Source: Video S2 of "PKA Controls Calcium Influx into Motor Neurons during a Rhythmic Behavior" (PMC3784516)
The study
The authors study how cAMP signalling acts in the GABAergic neurons AVL and DVB during the defecation motor program, a repeated cycle of muscle contractions that includes a posterior body wall contraction (pBoc) and an enteric muscle contraction (Exp). They combine behavior scoring with live calcium imaging.

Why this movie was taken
It shows the tail region of a young adult aex-2(sa3) mutant, which lacks a G protein-coupled receptor for a peptide released by the intestine. The worm also carries unc-13(s69), used to nearly paralyse it for imaging. The calcium sensor GCaMP3 (green, brighter when calcium rises) is expressed from a short unc-47 promoter (vjIs58), here to view DVB. Single panel, widefield, 40x oil objective, GFP filter, 4 frames per second. The printed clock runs from 32.503 to 47.602 s. There is no scale bar, and no structure is labelled in the frames.

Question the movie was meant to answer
How, if at all, do DVB fluorescence and tail movement change during one defecation cycle in this mutant?

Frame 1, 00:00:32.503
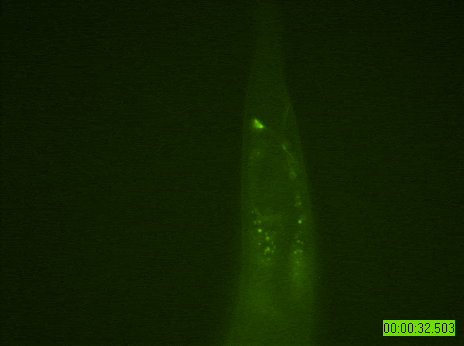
The defecation motor program is paced by the intestine, where calcium oscillations known from other work recur about every 50 s. At each cycle the intestine releases protons that drive pBoc directly, without neurons, and a peptide that acts through AEX-2 on DVB and its electrically coupled partner AVL (PMC9120479). In wild type, Gs and cAMP signalling then promote calcium entry and GABA release, which excites the enteric muscles to produce Exp, about 3 s after pBoc starts in freely moving worms (PMC10349088) but 5–6 s after it in the study's nearly paralysed worms with intact AEX-2. This mutant lacks the receptor, so the test is whether DVB still gains calcium once pBoc shows that the clock has ticked. Those unc-13 control worms still expel gut contents, so here both DVB calcium and Exp can be read.

DVB is probably the compact, bright cell body near the dorsal edge where the body narrows toward the tail tip, as expected for the dorsorectal ganglion. The faint fibre on the opposite, presumably ventral side fits its process, whose synaptic region gives the strongest calcium spike in the controls. Farther forward, the granules in two rows are probably autofluorescent gut granules flanking the intestinal lumen. The tail appears extended, consistent with relaxed muscle between contractions. DVB's visible signal shows sensor expression with some basal fluorescence; one frame cannot establish its calcium level or whether it is active.

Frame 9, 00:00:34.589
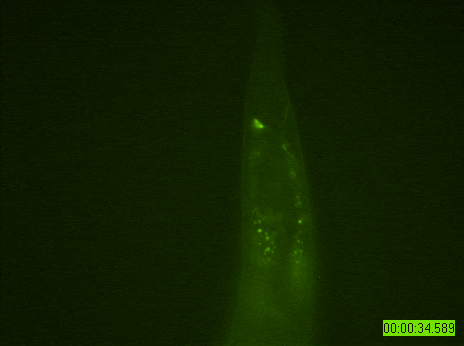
The tail stays at rest for these two seconds, with DVB at a steady baseline and the posterior body wall muscles relaxed. The DVB soma keeps its shape and brightness, with no GCaMP3 rise beyond frame-to-frame flicker, and the gut granules hold their spacing, so neither pBoc nor any pull on the intestine has begun. This silence does not yet reveal the aex-2 defect: DVB would probably be quiet in wild type too at this point in the cycle, before the intestine signals. It does provide the baseline against which any later change can be judged.

A faint process leaves the soma and crosses toward the fibre on the opposite side. This strengthens the identification of DVB, whose axon is known to run ventrally around the rectum into the preanal ganglion and then forward in the ventral cord, and makes at least part of that fibre probably DVB's own axon.

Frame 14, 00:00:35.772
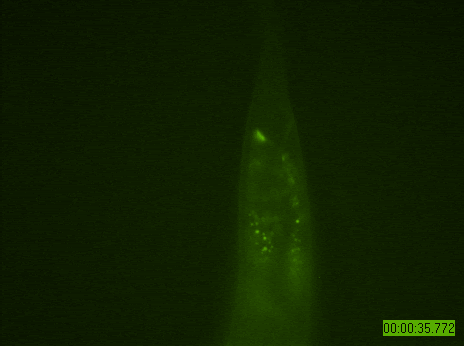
The posterior body wall muscles have begun to contract, most likely the start of pBoc. The tail stays still until about 35.56 s; then, within a single frame interval, DVB and the tissue around it are pulled forward toward the gut granules. The granules barely move, so the region between them and DVB shortens by roughly a tenth, as expected from local muscle shortening and not from the whole worm sliding.

From other work, the intestinal calcium peak drives proton export through the exchanger PBO-4, and the protons open PBO-5/PBO-6 channels on these muscles (PMC4657007). That path needs neither synaptic vesicle release nor AEX-2, which would explain why the contraction occurs in this double mutant. The intestinal clock has therefore probably ticked.

DVB shows no GCaMP3 rise. The soma looks dimmer and more smeared, but it is moving and probably leaving focus, so this is not evidence of falling calcium. In the study's nearly paralysed worms with intact AEX-2, the DVB spike comes 5–6 s after pBoc begins, so the informative window here is about 40.6 to 41.9 s.

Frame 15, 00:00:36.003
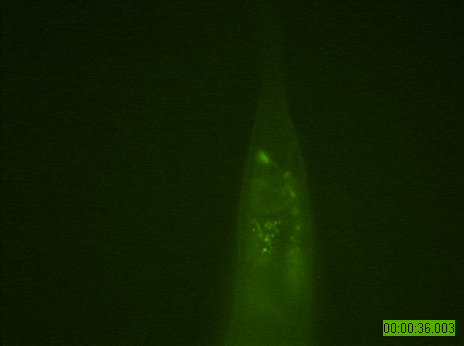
The posterior body wall muscles are now shortening hard, which makes pBoc a firm reading. In this 0.23 s step DVB is carried forward by about a third of the local body width, and the distance from it to the most forward bright gut granules shrinks by nearly a fifth. Displacement fades toward the head: DVB moves most, the ventral spots progressively less, and those forward granules hardly at all. The tail shortens without bending to either side, so dorsal and ventral muscles are probably contracting together, as expected if protons from the intestine reach all of them.

The intestine is now squeezed too. Its rearmost granules, still until now, crowd forward against those ahead, though some newly sharp granules probably reflect tissue moving into focus.

DVB's GCaMP3 signal does not rise; the soma looks softer and slightly dimmer, which motion and focus can explain. DVB is being moved passively, and it is still too early for the wild-type calcium response, so the receptor's absence remains untested.

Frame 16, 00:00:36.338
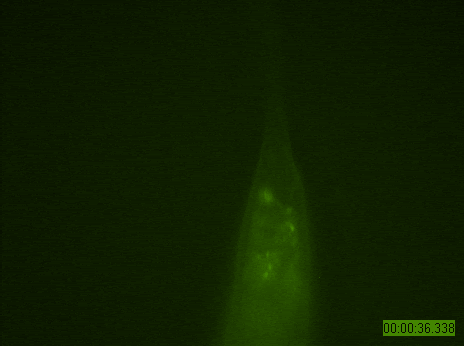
PBoc is still building, and the shortening has now spread along more of the body wall. DVB travels forward by a little over half the local body width in a third of a second. The most forward bright gut granules, nearly still before, now follow by roughly two-thirds of that distance. The gap between DVB and those granules closes by about another 15%, so tissue there is still compressing, while muscle farther forward is probably now pulling too; some sliding of the worm could add to this. DVB and its nearby ventral spots move almost together, although DVB's process still shortens by about a tenth, so the rectal region is carried forward by shortening ahead of it while being squeezed a little itself.

The posterior intestine is displaced and squeezed with the body wall. Its granules become fewer and blurred, more likely from motion and focus than real loss.

DVB still shows no GCaMP3 rise. Its softer, dimmer soma cannot be read as falling calcium, and by the timing in matched worms with intact AEX-2 the response is still more than four seconds away.

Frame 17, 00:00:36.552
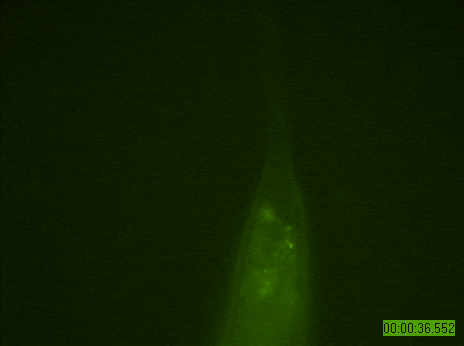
PBoc continues, but shortening has nearly stopped between DVB and the forward gut granules. In 0.21 s DVB, its ventral spots and the tapering body wall behind them all move forward by about a third of the local body width, and the granules cover almost the same distance. The gap between DVB and the granules closes by at most a few percent, against about 15% in the previous step. Muscle in this stretch is probably near its shortest length, so the pull now comes mainly from farther forward, where more body wall muscle has probably been recruited. Sliding of the worm could contribute, since its anterior is out of view.

The visible process still joins DVB to the ventral spots at the same length and angle, so the tissue around the rectum is being carried as a unit, with little local strain.

The second ventral spot has become sharp and about twice as bright as at rest, but DVB's soma and the first ventral spot on its process have not brightened. That makes squeezing and focus likelier than GCaMP3 reporting calcium entry along DVB. About 1 s after pBoc began, it is also well before the wild-type response is expected, so the loss of AEX-2 remains untested.

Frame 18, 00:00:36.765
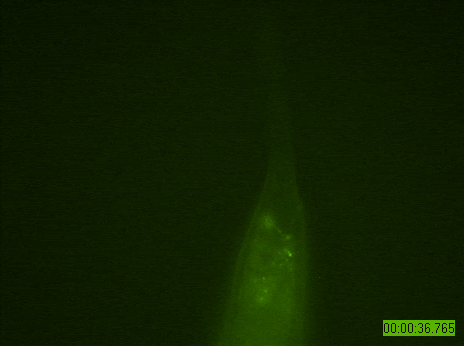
PBoc is slowing as the contracting body wall nears its shortest state. DVB moves forward only about half as far in 0.21 s as in the previous, equal interval. The gap between DVB and the forward gut granules closes by just 1–2%, so the tissue between them has practically stopped shortening. The remaining movement is almost wholly carriage of the tail by pull from farther forward, or a little sliding. The posterior muscles show no relaxation yet; they are probably holding tension, since the gap stays compressed. DVB's process is now more than a quarter shorter than at rest, so the rectal region has been squeezed too.

DVB still shows no clear GCaMP3 rise. Its process to the ventral side is easier to see, and the second ventral spot stays bright and sharp, but the soma and first spot do not brighten, so compaction and focus are the simpler explanation. The soma's dim centre is probably the nucleus, since GCaMP3 is largely excluded from nuclei. About 1.2 s after pBoc onset, the loss of AEX-2 remains untested.

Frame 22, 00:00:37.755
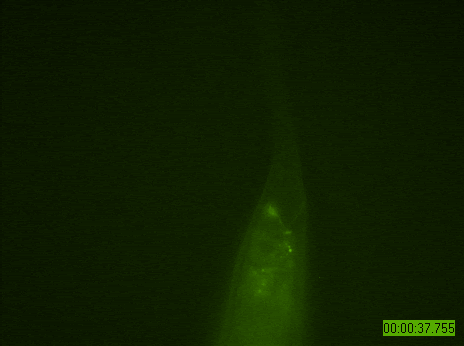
The posterior body wall muscles have passed peak shortening and begun to relax. The tail holds near its most forward position until about 37.1 s, roughly 1.5 s after pBoc began, then moves back at increasing speed. DVB retreats by about a fifth of the local body width and the forward gut granules by somewhat less, while the gap between them reopens by only about 6%. Most recoil therefore comes from muscle farther forward, or some sliding. Probably the intestinal protons are dispersing, their channels are closing and muscle calcium is being pumped away.

The squeezed rectal region is also starting to regain length: DVB retreats more than the ventral spots, so its process lengthens by a few percent and steepens, though it is still about a quarter shorter than at rest. A faint line behind those spots, reaching the ventral surface, may be the rectal or anal cuticle.

DVB's soma looks more compact and slightly brighter at the end, but sharper focus could explain this, and there is no clear GCaMP3 rise. The second ventral spot stays bright without a matching rise in the first spot. At 2.2 s after pBoc onset, worms with intact AEX-2 imaged this way would still be silent.

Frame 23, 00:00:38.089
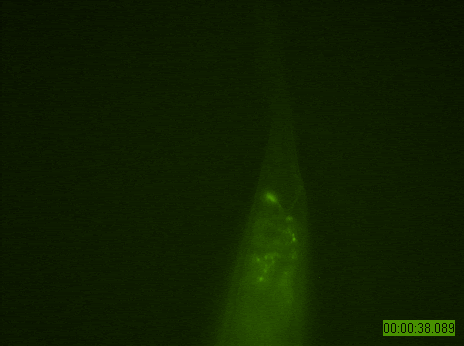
The posterior body wall muscles are still relaxing. DVB, its ventral spots and the gut granules retreat by roughly a fifth to a quarter of the local body width in 0.33 s, less than half the pace of the fastest pBoc shortening. The gap between DVB and the forward granules reopens by only about 2%, but this hides an uneven recovery. DVB's process lengthens by about 12%, and the two ventral spots move apart, so the squeezed rectal region is re-extending. The stretch between those spots and the granules has not yet lengthened and is carried back as muscle farther forward relaxes, or with some sliding. Proton-driven tension is probably fading unevenly along the tail.

DVB's soma looks brighter and more compact, about 2.5 s after pBoc began. The gut granules sharpen and brighten alongside it, and the soma is still no brighter than at rest, so slower motion and better focus are the simpler explanation. The first ventral spot on DVB's process does not brighten and the second fades, so there is no clear GCaMP3 response. No abrupt rectal tug suggests Exp, and in matched worms with intact AEX-2 neither would be due for about another three seconds.

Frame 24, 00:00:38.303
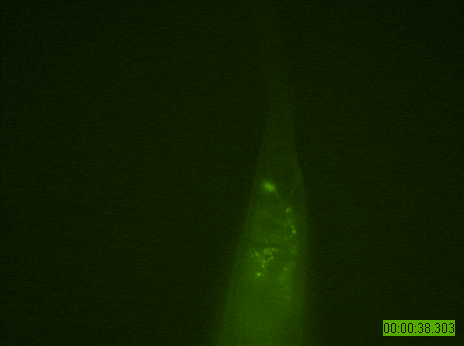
Re-extension now spreads from the rectal region into the rear of the intestine as the rearmost body wall muscles relax. In 0.21 s DVB retreats by about a fifth of the local body width, the ventral spots by somewhat less, and the forward gut granules by about a tenth. The gap between DVB and those granules reopens by roughly 8%, compared with about 2% in the previous step. This gradient reverses the one at pBoc onset, and sliding of the whole worm could not produce it. The residual tension in these rear muscles is probably now falling, as their proton-gated drive fades.

DVB's process lengthens by a little under a tenth as the soma moves away from the ventral spots. It remains shorter than at rest, so the neuron is recovering from compression, not being overstretched.

About 2.7 s after pBoc began, DVB's GCaMP3 signal is essentially unchanged. The soma and the first ventral spot show no calcium rise, and there is no forward rectal tug suggesting Exp. In worms with intact AEX-2 imaged this way, DVB would also still be silent, so the missing response does not yet count against it.

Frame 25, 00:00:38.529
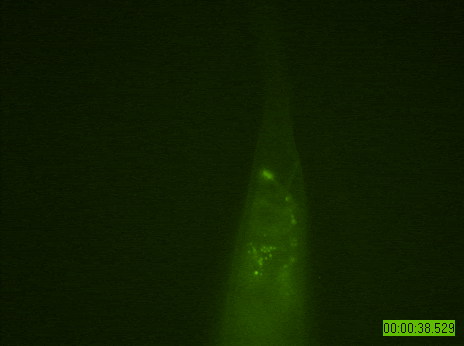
The rearmost body wall muscles now account for most of the relaxation, so the stretch between rectum and rear intestine re-extends while tissue farther forward has almost stopped. In 0.23 s DVB retreats by about a fifth of the local body width and the nearby ventral spots almost as far. The forward gut granules hardly move, so the gap between them and DVB reopens by about 12%, the largest step so far. Most of this lengthening lies between the ventral spots and the granules, where the compressed rear of the intestine and front of the rectum probably regain length. DVB's process lengthens only about 5% and is now close to its resting length, so the neuron is largely carried along.

About 3 s after pBoc began, the soma shows no distinct GCaMP3 rise, and the first ventral spot stays at its resting level. Nor is there a forward rectal pull. Freely moving wild-type worms reach Exp at about this time, but nearly paralysed worms with intact AEX-2 respond two to three seconds later, so this silence cannot yet be assigned to the missing receptor.

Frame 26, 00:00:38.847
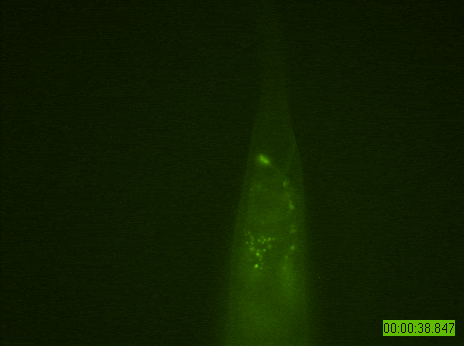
The posterior body wall is still relaxing, and lengthening has resumed farther forward while the rear stretch eases more slowly. In 0.32 s DVB retreats by about a quarter of the local body width and the forward gut granules by about half that distance. Those granules had almost stopped in the previous step, so body wall farther forward is probably lengthening again, though slight sliding could contribute. The gap between DVB and these granules still reopens by about 7%, and the granules spread apart slightly along the body, as expected if the squeezed intestine is regaining length.

The rectal region is carried as a unit: DVB and the nearest ventral spots move almost equally, and DVB's process keeps nearly its length.

About 3.3 s after pBoc began, DVB's GCaMP3 signal shows no clear rise in the soma or at the first ventral spot, and the retreat is smooth, without a forward rectal tug. DVB is still in the interval when matched worms with intact AEX-2 are silent, so this adds baseline more than evidence about the receptor.

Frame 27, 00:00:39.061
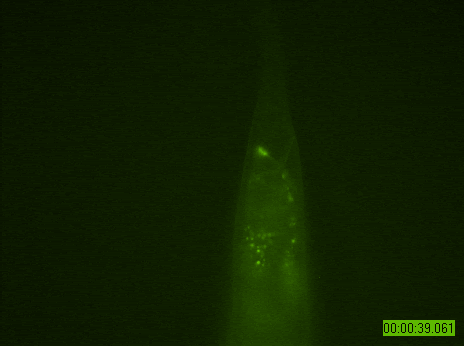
The rearmost body wall muscles are still relaxing, now at a slightly slower pace. In 0.21 s DVB and the nearest ventral spot both retreat by about a seventh of the local body width. The rear gut granules move back by roughly half to two-thirds as much, and the most forward ones by less than half. The gap between DVB and those forward granules reopens by about 4%, compared with 7% in the previous, longer interval. The posterior intestine and front of the rectum are therefore still regaining length, probably by passive elastic recoil as proton-driven tension fades. Behind them, DVB's process keeps its length, so the rectal region is carried as a unit.

About 3.5 s after pBoc began, DVB's soma and first ventral spot are no brighter than at rest, and the steady backward drift shows no forward rectal tug. Neither calcium entry nor Exp has occurred, but in worms with intact AEX-2 imaged this way both would still lie about two seconds ahead.

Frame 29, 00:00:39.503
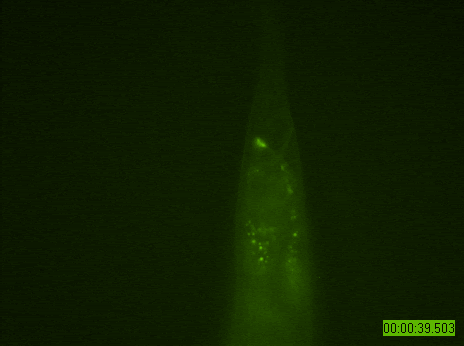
The posterior body wall muscles are in the slow tail of relaxation, with lengthening at about half its previous rate. DVB retreats by about a seventh of the local body width in 0.44 s, at an even pace. The nearest ventral spot keeps up with it, and the most forward gut granules move a little under half as far. The gap from DVB to those granules reopens by about 4%, as much as in half the time before. The posterior intestine and front of the rectum are therefore still regaining length, probably with little proton-driven tension left and elastic recoil nearly spent. The tail also swings slightly toward the dorsal side, so dorsal and ventral muscles may be relaxing a little unevenly.

DVB's process barely changes length, and neither its soma nor the first ventral spot shows a GCaMP3 rise about 3.9 s after pBoc began. The rectal region keeps drifting backward without a forward tug, so Exp is not visible. Matched worms with intact AEX-2 would also be silent at this stage, with the response a second or more away.

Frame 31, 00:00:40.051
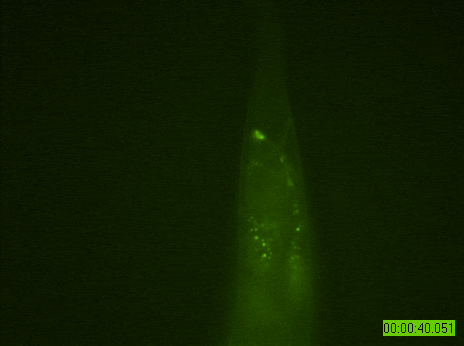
The posterior body wall is nearing its rest length, with relaxation slowing further. DVB retreats by about a seventh of the local body width in 0.55 s, and the forward gut granules by roughly half that distance. The gap between them reopens by only about 4%, mostly in the first 0.33 s. The posterior intestine and front of the rectum are therefore regaining their last length, probably by passive recoil. The slight dorsal swing of the tail relative to the gut continues.

DVB's process keeps its length, and the thin fibre linking the first two ventral spots, seen at rest, is again visible. The first spot lies where the synaptic region of DVB flares in worms with intact AEX-2, so it is probably a synaptic swelling of DVB. The second is less certain: a swelling, another GABAergic cell in the preanal ganglion, or nearby gut granules.

About 4.5 s after pBoc began, DVB's soma shows its dim centre and a bright patch where the process leaves, but no overall GCaMP3 rise, and the first spot is at or slightly below its resting level. There is no forward rectal tug either. By the timing in matched worms with intact AEX-2, the decisive window opens only after this, at about 5 s.

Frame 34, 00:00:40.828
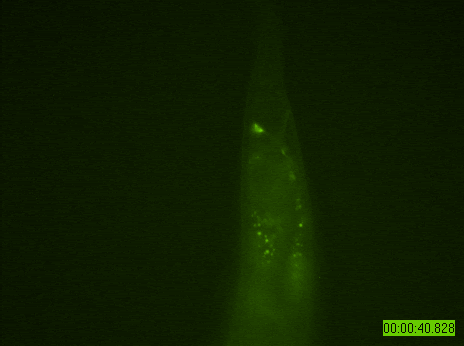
DVB enters the time when it should respond, and stays silent. In matched worms with intact AEX-2 its spike starts 5–6 s after pBoc begins, brightening the ventral synaptic region severalfold in the best-focused cases. By 5.2 s here, the first ventral spot stays at or slightly below its resting GCaMP3 level and the soma does not rise. There is also no forward rectal tug. Only the opening of the window has been covered, so the test is not finished.

The posterior body wall muscles are near the end of relaxation, with recoil still slowing. DVB moves backward by about a tenth of the local body width in 0.78 s, roughly half its previous average rate, and its speed falls through the interval. The forward gut granules retreat about half as far, so the gap to DVB reopens by only 2–3%. The intestine and rectum are probably regaining their last length passively, with little proton-driven tension left. The gut also shifts slightly ventrally relative to DVB, continuing the mild bend.

DVB and the ventral spots on its process move almost together. The soma looks more triangular and its dim centre is less distinct; a small turn or focus change could explain this.

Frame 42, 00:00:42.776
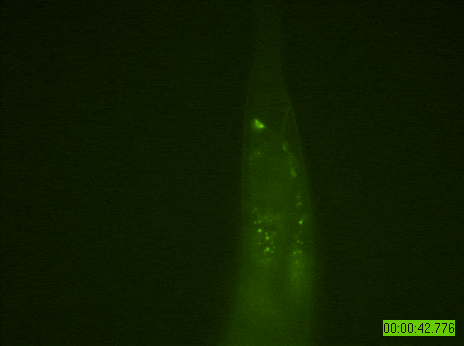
DVB passes through the time of its normal response without a calcium spike. In the study's unc-13 worms with intact AEX-2, the ventral synaptic region flares and the soma brightens 5–6 s after pBoc begins, which corresponds here to about 40.6 to 41.9 s. At that time the first ventral spot remains at or slightly below its resting level, and the soma keeps its triangular shape with GCaMP3 steady to within a few percent. The slow tail movement can no longer easily hide a rise of that size.

Exp is missing too. In the wild-type control, the tail jerks forward by a large fraction of a body width within half a second and gut contents come out. Here DVB only drifts backward, and nothing is expelled.

The posterior body wall has almost finished relaxing. Over 1.95 s DVB moves backward by about a twelfth of the local body width, most of it by about 41.6 s, and the gap to the gut granules reopens by less than 2%. Proton-driven tension has probably gone.

About 7.2 s after pBoc began, silence after a clear pBoc fits a break between the intestinal clock and the neuron, as expected without AEX-2, although this single cycle cannot by itself assign the cause.

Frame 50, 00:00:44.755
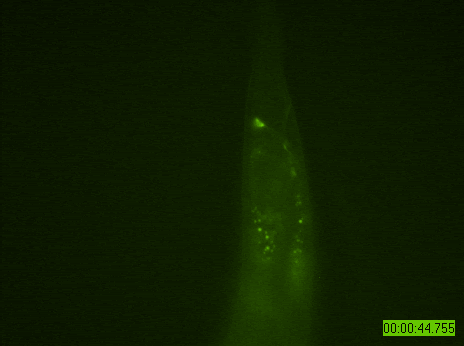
The tail is now practically at rest. Over these two seconds DVB and the gut granules drift backward together by only about 2% of the local body width, and the gap between them does not measurably change. pBoc relaxation is therefore essentially complete, and the intestine has probably entered the long quiet phase before its next calcium peak.

DVB keeps its triangular soma and basal GCaMP3 signal, with no rise beyond flicker, and the rectal region makes no forward tug. Because the neuron is almost stationary, motion is now a poor explanation for the missing response, which extends to about 9 s after pBoc began. DVB's process can be followed more continuously from the soma to the first ventral spot. A slight change in focus or tilt would explain that without higher calcium, since the soma is no brighter. It further supports that spot being an axonal swelling or a contact along DVB's path.

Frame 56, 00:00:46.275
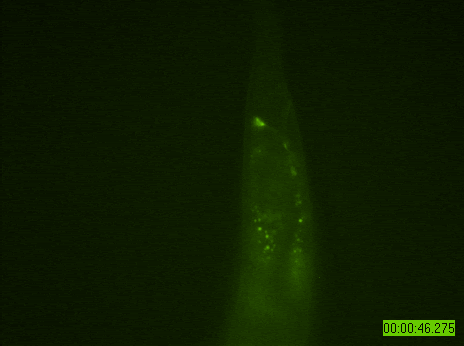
The system stays at rest, with no event beyond a residual backward drift of DVB of about 2% of the local body width and about 1% in the gut granules. The posterior muscles hold their relaxed length, so the intestine is probably still in its quiet phase between calcium peaks.

DVB remains at its basal GCaMP3 level about 10.7 s after pBoc began, and the rectal region makes no forward tug. The soma's dim centre and brighter corner, where the process leaves, come and go slightly without an overall rise, so they probably reflect focus and nuclear exclusion of the sensor, not local calcium entry.

The strong pBoc argues that the intestinal clock ticked, which places the likely fault between intestine and DVB. The same sensor in unc-13 worms with intact AEX-2 reports a clear DVB spike after pBoc, followed by Exp, so neither the sensor nor unc-13 loss is a likely cause of the silence. This movie does not itself show that the sensor in this particular DVB can report a rise. Without AEX-2 the intestinal peptide should also fail to excite AVL, which in wild type drives DVB through gap junctions (PMC9120479), so both routes to DVB would be lost.

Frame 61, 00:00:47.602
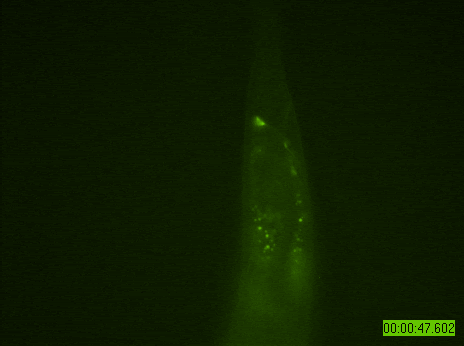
The tail stays at rest through the end of the movie: DVB moves by no more than 1–2% of the local body width and the gut granules keep their places, so the posterior muscles hold their relaxed length. With only one pBoc recorded, the intestine's period cannot be measured, but it is probably still between calcium peaks.

DVB's GCaMP3 signal remains basal about 12 s after pBoc began, and the rectal region makes no forward tug. The fibre between the first two ventral spots is slightly clearer, but the soma does not brighten with it, so a small focus change is likelier than calcium entry in the axon.

Over this cycle the body wall contracted and relaxed without visible DVB activation. That fits the proton path working while the peptide path, which needs AEX-2 to raise cAMP and admit calcium, fails. The missing Exp supports the same reading, because unc-13(s69) worms with intact AEX-2 still perform Exp; loss of unc-13 alone therefore does not explain it.

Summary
The intestine paces defecation. From other work, its calcium peak releases protons that contract the posterior body wall muscles directly (PMC4657007), and a peptide that acts through AEX-2 on AVL and DVB (PMC9120479); cAMP signalling then admits calcium into DVB, which drives Exp. In this mutant the first output appears and the second does not. The tail rests until about 35.56 s, then pBoc begins near DVB, and the pull spreads forward. DVB, the rectal region and the rear of the intestine are drawn forward until about 37.1 s, by well over one local body width in all, and the rectal region is squeezed. Relaxation starts mostly as recoil from farther forward. The rectal region re-extends clearly by 38.1 s and the rear intestine just after it; relaxation then slows through 41.6 s and returns the tissues almost to their starting positions. DVB shows no GCaMP3 spike in its soma or at the first ventral spot, its likely synaptic region, and the rectum makes no forward tug through 47.6 s, about 12 s after pBoc onset. The proton path therefore probably works while the peptide path fails.

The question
The movie answers clearly for movement and, beside the study's controls, fairly clearly for fluorescence. One strong pBoc occurs (35.56 to about 37.1 s; 36.765 is near its peak), followed by slow relaxation (38.529, 40.051). In unc-13 worms with intact AEX-2, DVB spikes 5–6 s after pBoc begins, up to about fivefold in the ventral synaptic region, and expulsion follows in the wild-type control. The matching window here, about 40.6 to 41.9 s, is silent: the first ventral spot stays at or below its resting level and the soma is steady. The soma dims during pBoc and recovers, probably through focus and motion, and stays a few percent below its starting level, as slow bleaching would explain. The second ventral spot more than doubles in brightness while the tail is contracted and fades as it re-extends, which fits compaction and focus better than calcium. A small or brief rise during fast movement cannot be excluded. No Exp is visible, and since unc-13(s69) worms still perform Exp, that loss points to the missing receptor too. One worm and one cycle remain a small sample.

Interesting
1. Muscle relaxation takes about three times as long as shortening, and length returns in order: around DVB's process first, then between the rectum and the gut granules. Protons or muscle calcium may clear unevenly, or passive mechanics may set the order. The sequence is fairly certain, the cause is not. Image muscle calcium and a pH sensor on the muscle surface together.

2. DVB's process shortens by more than a quarter during pBoc and then recovers, never exceeding its resting length, without a visible calcium spike. Compression of this size is apparently insufficient to activate DVB without AEX-2. Confidence is moderate, because motion and focus limit sensitivity at the peak. Deform the tail with and without AEX-2 while imaging GCaMP with a calcium-insensitive red marker.

3. A fibre joins the first two ventral spots, clearest at rest, and they move with DVB. The first lies where DVB's synaptic region flares in controls, so it is probably a synaptic swelling; the second may be another swelling, a preanal cell body or gut granules. Its brightening during pBoc is unexplained. Label DVB alone with a synaptic vesicle marker and a calcium-insensitive colour, and measure both spots separately from the soma.

